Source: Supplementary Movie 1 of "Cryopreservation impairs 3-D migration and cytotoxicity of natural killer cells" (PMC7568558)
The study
The authors expand NK cells from the blood of healthy donors for 14 days, use them fresh or after freezing and thawing, and compare them in standard assays and in 3-D collagen gels.

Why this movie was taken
It shows NK cells mixed with K562 human leukaemia cells, the targets, in a 1.2 mg/ml collagen gel (600,000 NK and 120,000 K562 cells per 2.5 ml in the methods). Left panel, "before": fresh NK cells. Right panel, "after": cryopreserved NK cells. Bright field, no fluorescent marker; each frame is a minimum intensity projection of a z-scan through the gel (about 1 mm thick), so cells at different depths appear together as dark spots. Blue circles mark example K562 cells and magenta circles example non-motile NK cells; not every cell is circled. The printed clock (h:min:s) runs from 00:00:00 to 07:46:00, about 2 min per movie frame. Scale bar 50 µm.

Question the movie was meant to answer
How do NK cells move and interact with K562 cells in a 3-D gel, and does this differ between fresh and cryopreserved NK cells?

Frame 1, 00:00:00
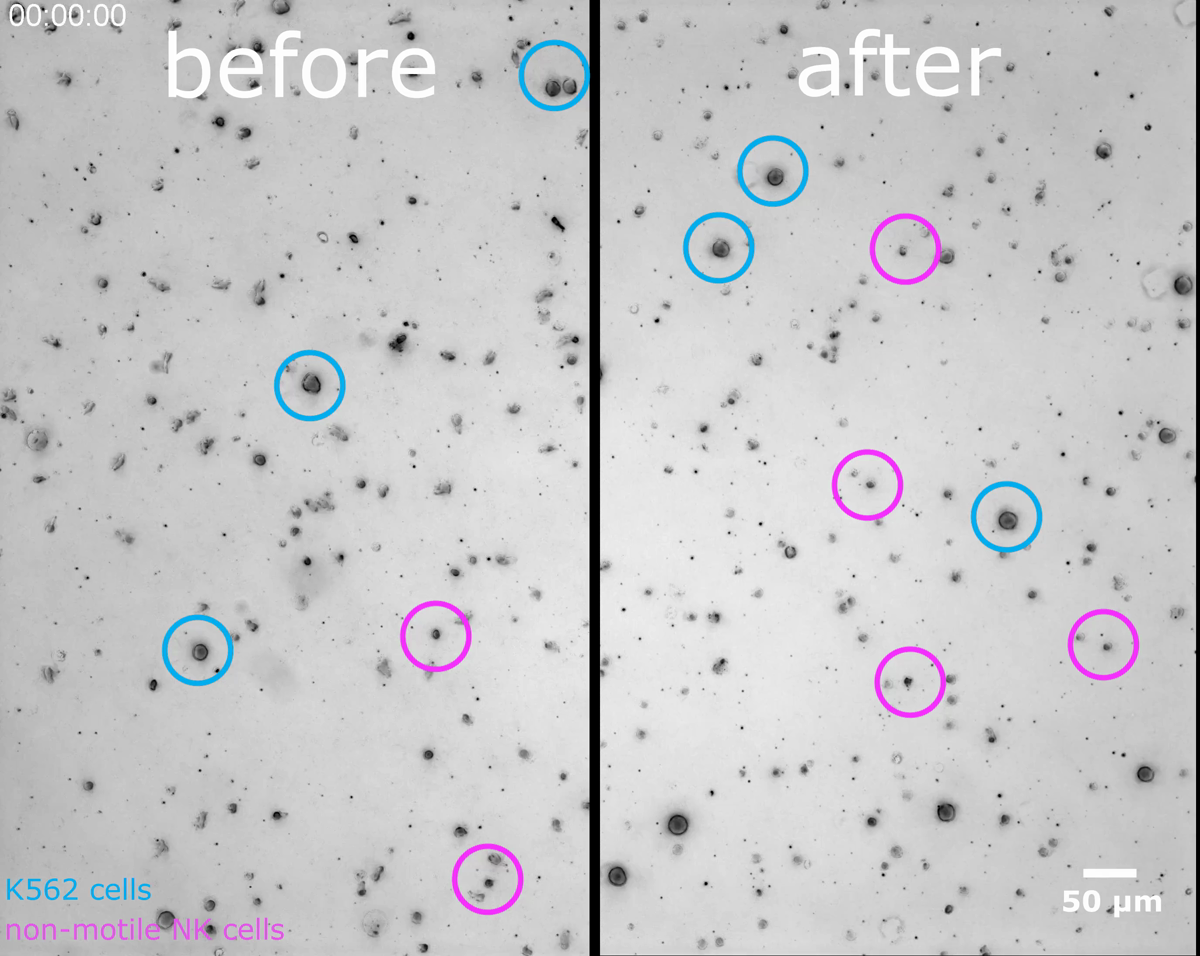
Two kinds of human cell share a loose collagen mesh here: NK cells, which must search, and K562 leukaemia cells, which are the prey, mixed at about five to one. K562 cells carry almost no MHC class I, so they fail to engage the inhibitory receptors that normally restrain NK cells, while their stress ligands engage activating ones. Killing requires contact: the NK cell forms a synapse and releases perforin and granzymes, or engages death receptors. In a gel, targets do not settle onto NK cells as they do in a well, so each NK cell must crawl to them, in lymphocytes typically by actomyosin-driven amoeboid movement. The experiment asks whether freezing and thawing harms this search, the killing step, or both.

At time zero the K562 cells are large, round and mostly smooth-edged, with no widespread destruction in either panel. Many fresh NK cells are already irregular or elongated, suggesting polarised, crawling cells, whereas the circled non-motile ones are small, dark and compact. More of the cryopreserved NK cells look rounded, probably fewer are polarised, but a still frame cannot show motility. Cells that seem to touch may lie at different depths, so contacts must be judged by whether they persist.

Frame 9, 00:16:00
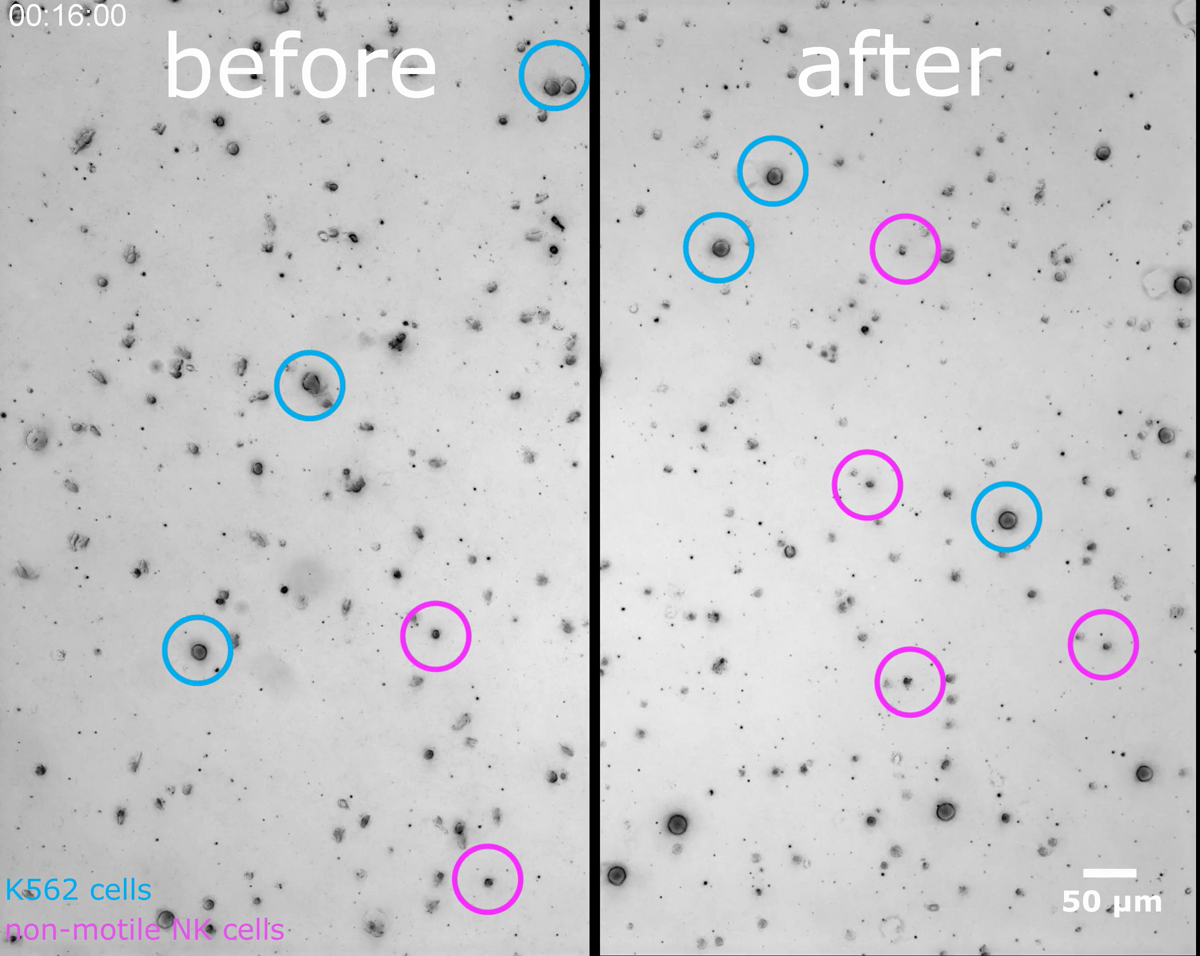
The fresh NK cells are actively searching, while most cryopreserved ones stay put. Over 16 minutes the fresh population rearranges almost completely, many cells shifting by more than a body length between 2-minute frames and changing outline as they go. The K562 cells and the circled compact NK cells hold position in the same gel, so this is crawling rather than drift, probably driven by actin protrusion and rear contraction. Their irregular shapes at time zero did mark motile cells.

This movement already brings encounters: NK cells pass around the lower circled K562 cell between about 8 and 14 minutes without visibly staying, and an elongated cell lies against the upper one at 14 to 16 minutes, though depth overlap is possible. Both targets remain intact.

After freezing, nearly every NK cell keeps its place, with only a few moving, so few can reach prey. Death, incomplete recovery or cytoskeletal damage could explain this; bright field cannot separate them.

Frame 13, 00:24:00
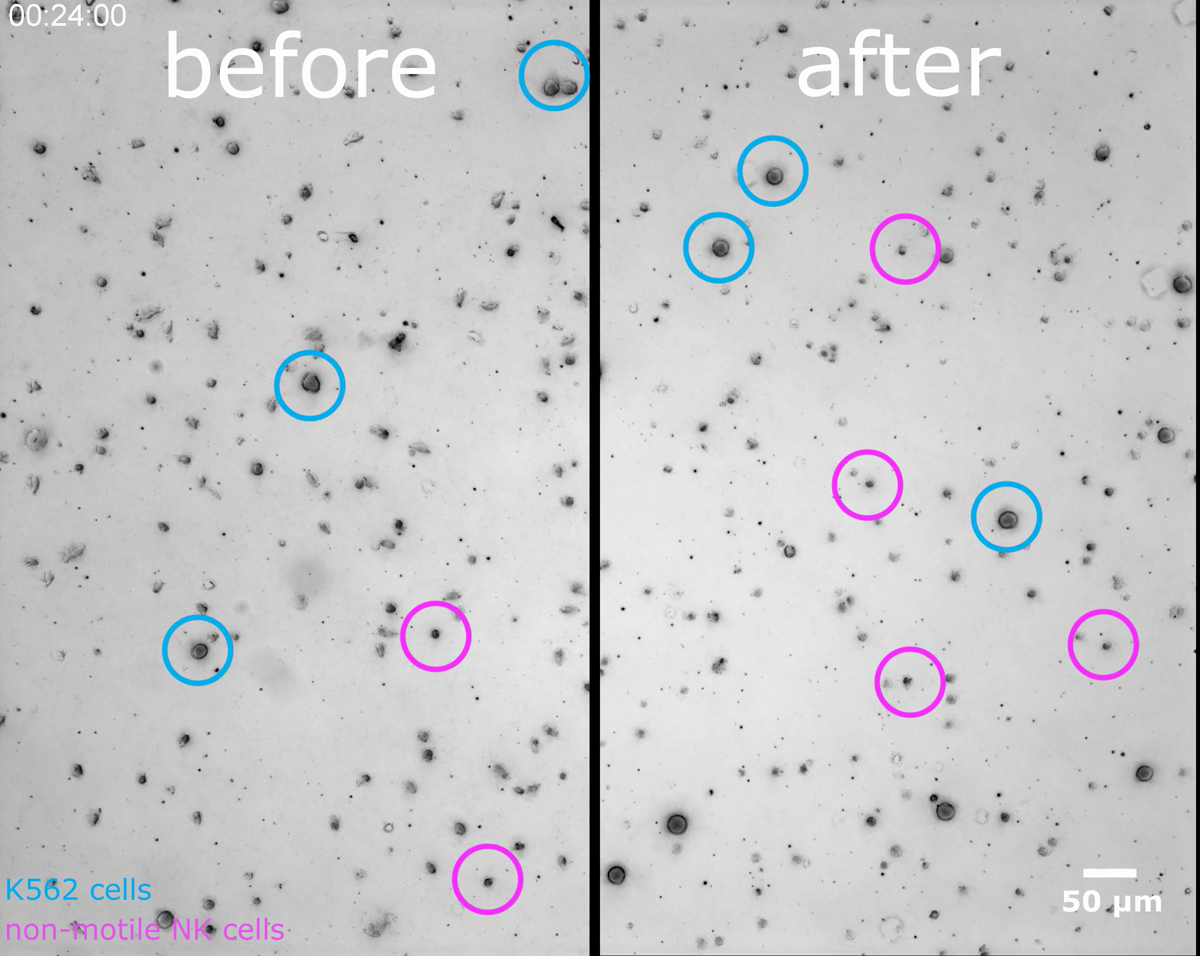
The fresh NK cells are sampling their targets in brief visits rather than settling into visibly stable synapses. The elongated cell beside the upper circled K562 has moved off by 18 to 20 minutes. Other NK cells appear on different sides of the target at about 20 and 22 minutes, and those nearest have mostly moved out to its surroundings by 24, so its earlier contact was probably a short probe. This K562 cell has a somewhat angular outline but is not broken up. In other cytotoxic-lymphocyte systems, short contacts can deliver sublethal damage that accumulates; whether any perforin was released here cannot be seen. Near the lower circled K562, one NK cell lingers a short distance away, and by 24 minutes another lies close to the intact target.

Most cryopreserved NK cells remain in place, but not all have lost motility. A small cell, probably NK, now lies against an uncircled K562 in the lower gel, where none was at 16 minutes. Freezing therefore seems to leave a minority able to search, though one frame cannot establish engagement.

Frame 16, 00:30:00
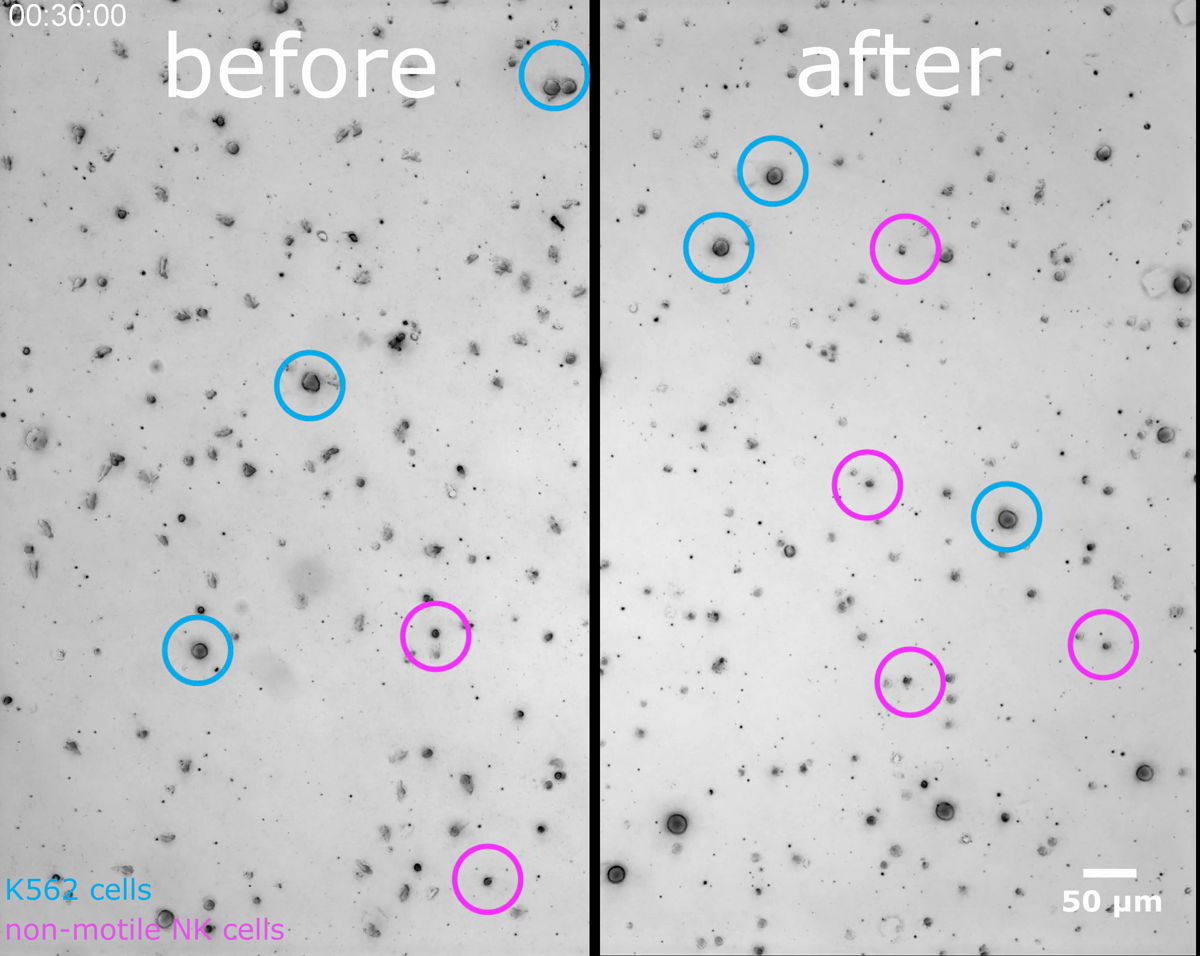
The fresh NK cells keep making short visits, but one target now gets more sustained attention. Around the angular upper circled K562, a pale, irregular NK cell comes in from above at 26 minutes, lies over its shoulder at 28 and stretches along its flank at 30. This is probably one cell crawling round the target, though successive visitors could look the same. In other NK systems such scanning can precede a stable synapse; here the target stays whole, and its angularity predates this visit, so it does not by itself show damage. The other circled targets receive only passing attention: a cell beside the touching K562 pair at 28 minutes has gone by 30, and the one close to the lower target has left.

Among the cryopreserved cells, the small one touching the lower K562 has moved a short distance away by 30 minutes, leaving it intact. This supports a residual motile minority, but without sustained engagement; most of its neighbours remain fixed.

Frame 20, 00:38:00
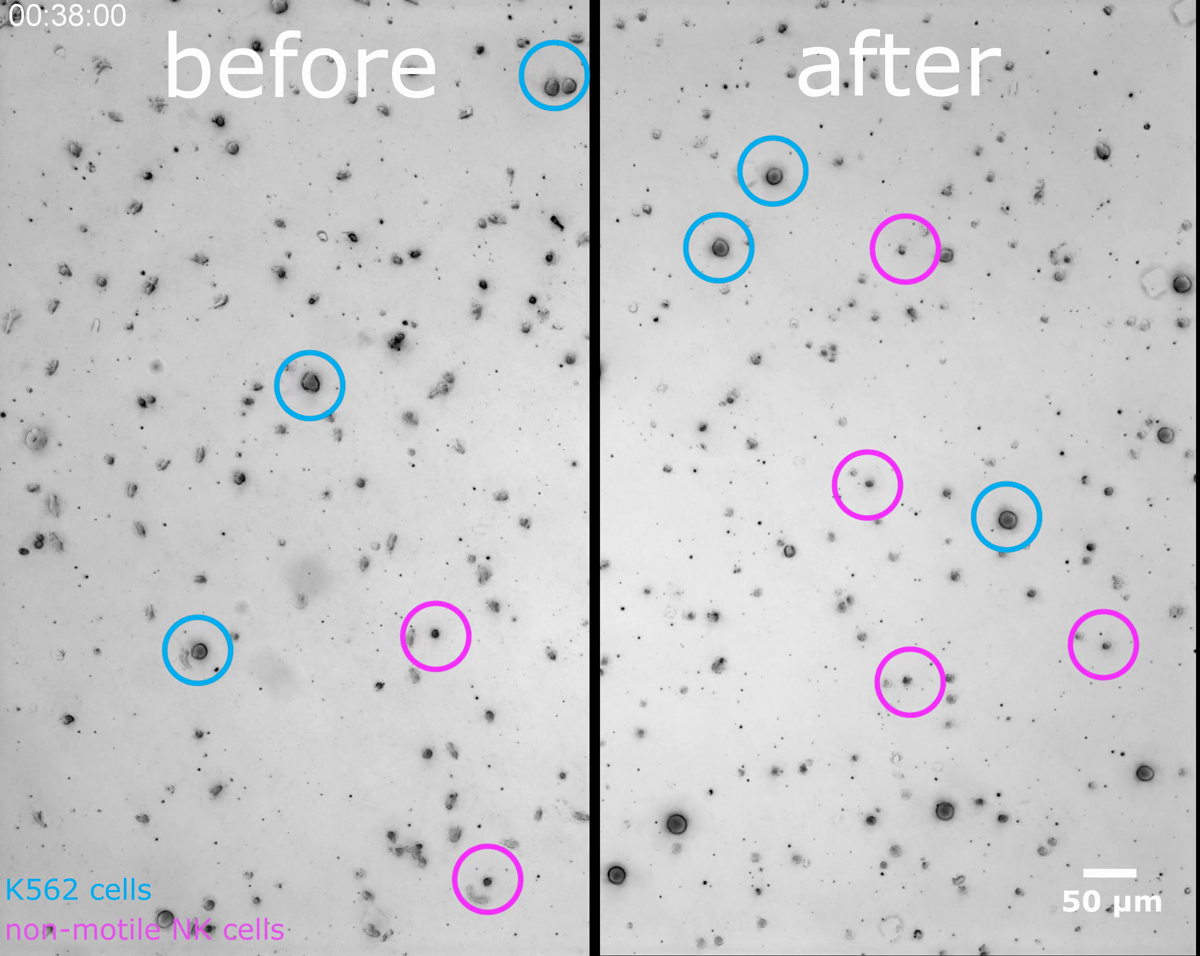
The fresh NK cell scanning the angular upper K562 appears to have disengaged without forming a lasting synapse. The pale cell on its flank at 30 minutes was probably the one just off its lower side at 32 and farther away at 34. Other NK cells pass below by 38, but the target keeps the same outline, so this "more sustained attention" was still only a visit of several minutes, with no visible kill.

Search continues at full pace, and a pale, elongated NK cell now lies along one side of the intact lower circled K562. Its curved fit suggests contact, though it could lie at another depth. Motile NK cells also appear beside both circled compact ones, which stay put. Nearby gel is therefore passable, and their immobility is probably intrinsic, such as death or failure to polarise.

Among cryopreserved cells, only a few small ones shift, and the circled K562 cells remain intact and without an evident new, lasting partner.

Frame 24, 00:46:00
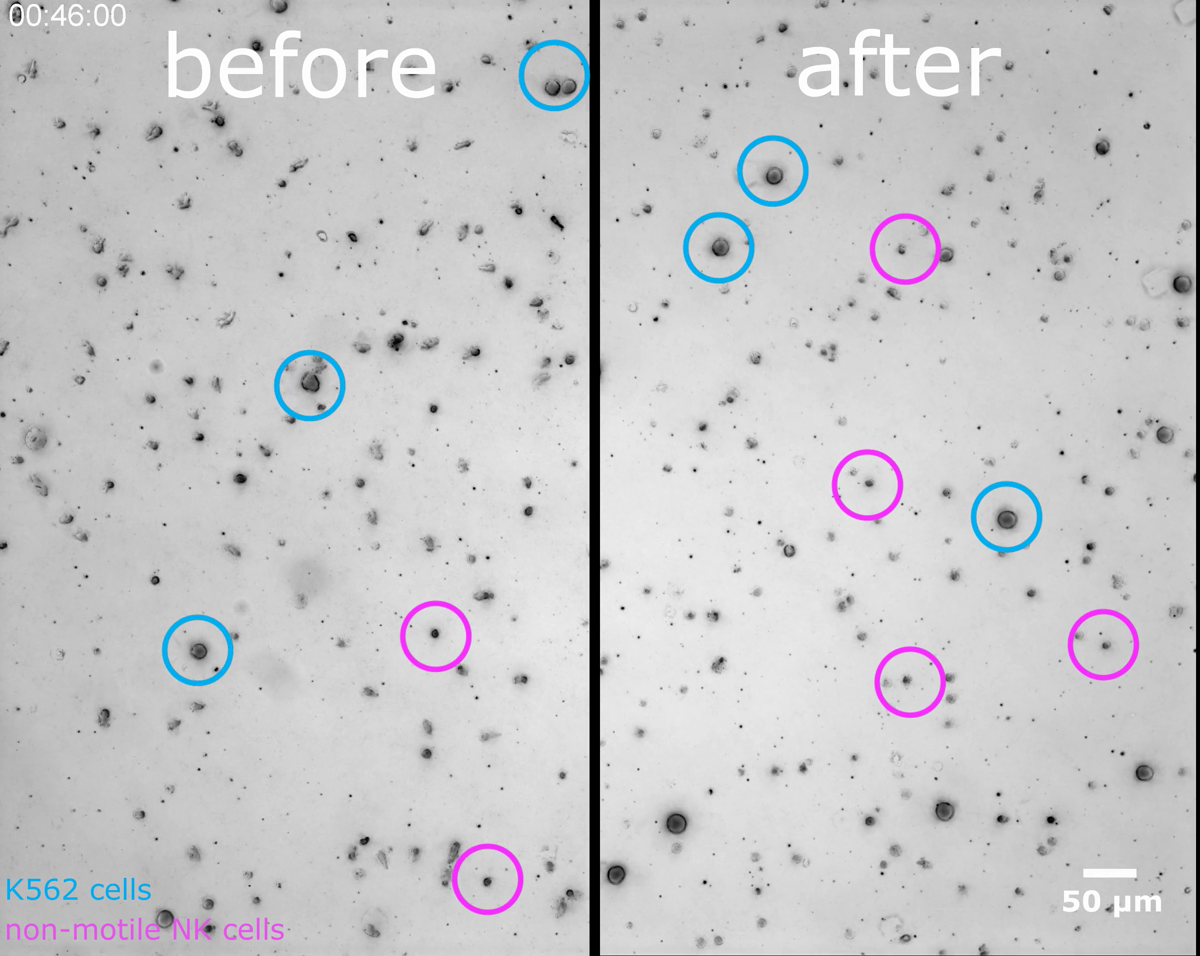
The fresh NK cells keep returning to the angular upper K562, and over these 8 minutes at least one lies close to it almost continuously. One is at its lower side at 40 minutes, a spread, irregular cell lies just beneath it at 42, smaller profiles remain below at 44, and by 46 another NK cell sits over its upper side. This could be one cell crawling round the target or several in turn. Chance traffic may explain it at this NK density, though attraction or brief adhesion is possible. The target's outline holds, so there is no visible kill.

The pale NK cell beside the lower circled K562 has gone by 46 minutes, leaving the target intact, so that apparent contact was also brief or only depth overlap.

Among the cryopreserved cells, a few small ones shift, but most keep their exact places. Their K562 cells stay round and largely unvisited, so the limiting step still looks like search.

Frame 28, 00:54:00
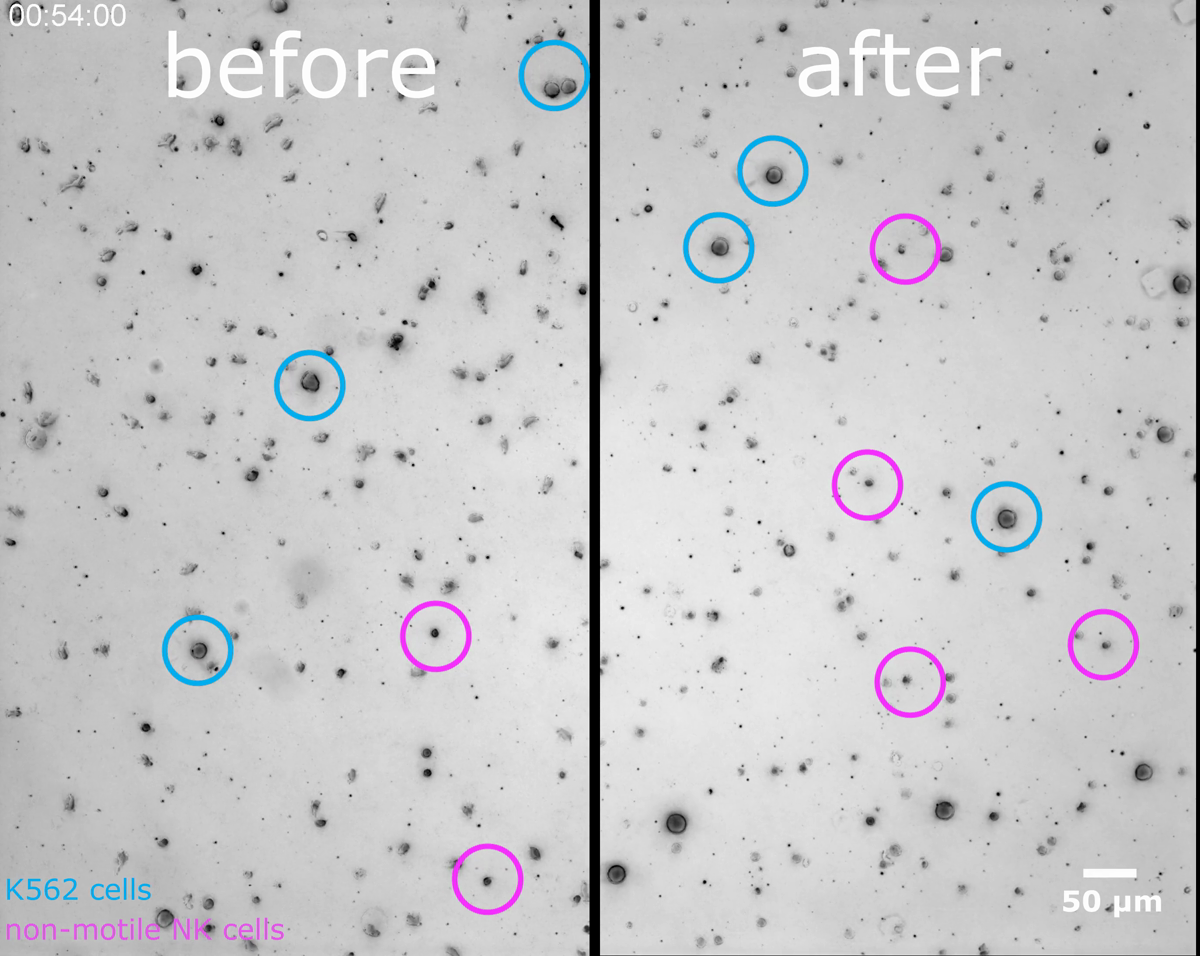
The fresh NK cells break off their run of visits to the angular upper K562, which again survives. The NK cell over its upper side at 46 minutes gives way to a pale profile at its upper left at 48 and 50. By 54 minutes little touches the target, and the nearest dark NK cell lies just off its upper right. The target's outline is unchanged, so about 10 minutes of near-continuous company caused no visible death. That favours chance traffic or brief probing over a stable synapse, although sublethal injury would be invisible here.

Attention turns to the lower circled K562: by 54 minutes one NK cell lies at its lower right and another approaches from above. The target remains round, and overlap in depth is still possible.

Among cryopreserved cells, a small one has appeared beside the uppermost circled non-motile NK cell, another sign of the motile minority. Most others stay fixed, and the circled K562 cells remain intact with no clear new partner.

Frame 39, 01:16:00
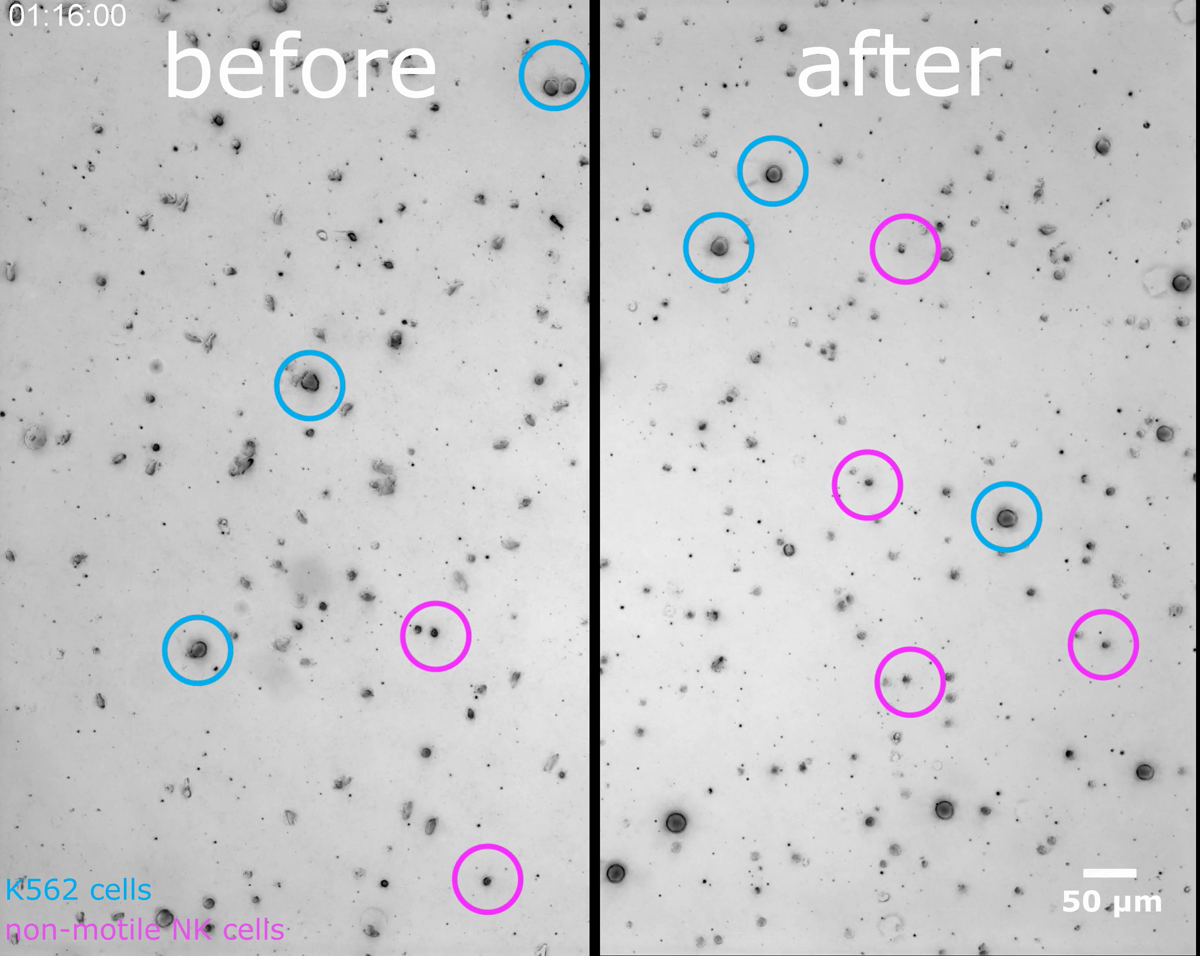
The fresh NK cells resume their visits to the angular upper K562, so the break at 54 minutes was only a lull. Pale, crawling NK cells lie at its lower side at 58 minutes, its left at 1:02 and its top at 1:04. A compact one lies beneath it at 1:08, and a spread one covers its upper left flank by 1:16. The changing position and shape suggest successive visitors or one cell circling, not a fixed synapse. The outline still holds, so no kill is visible. The lower circled K562 is also visited repeatedly, and by 1:16 an NK cell probably overlaps it.

Elsewhere, fresh NK cells now bunch into two small groups with no obvious target inside. Smaller groups came and went earlier, so this may be brief NK-NK adhesion or crossing paths at different depths.

Among cryopreserved cells, the small one beside the uppermost circled NK cell has left and another appears to its upper right, perhaps the same cell. Nearly all others stay fixed, and the circled targets remain intact.

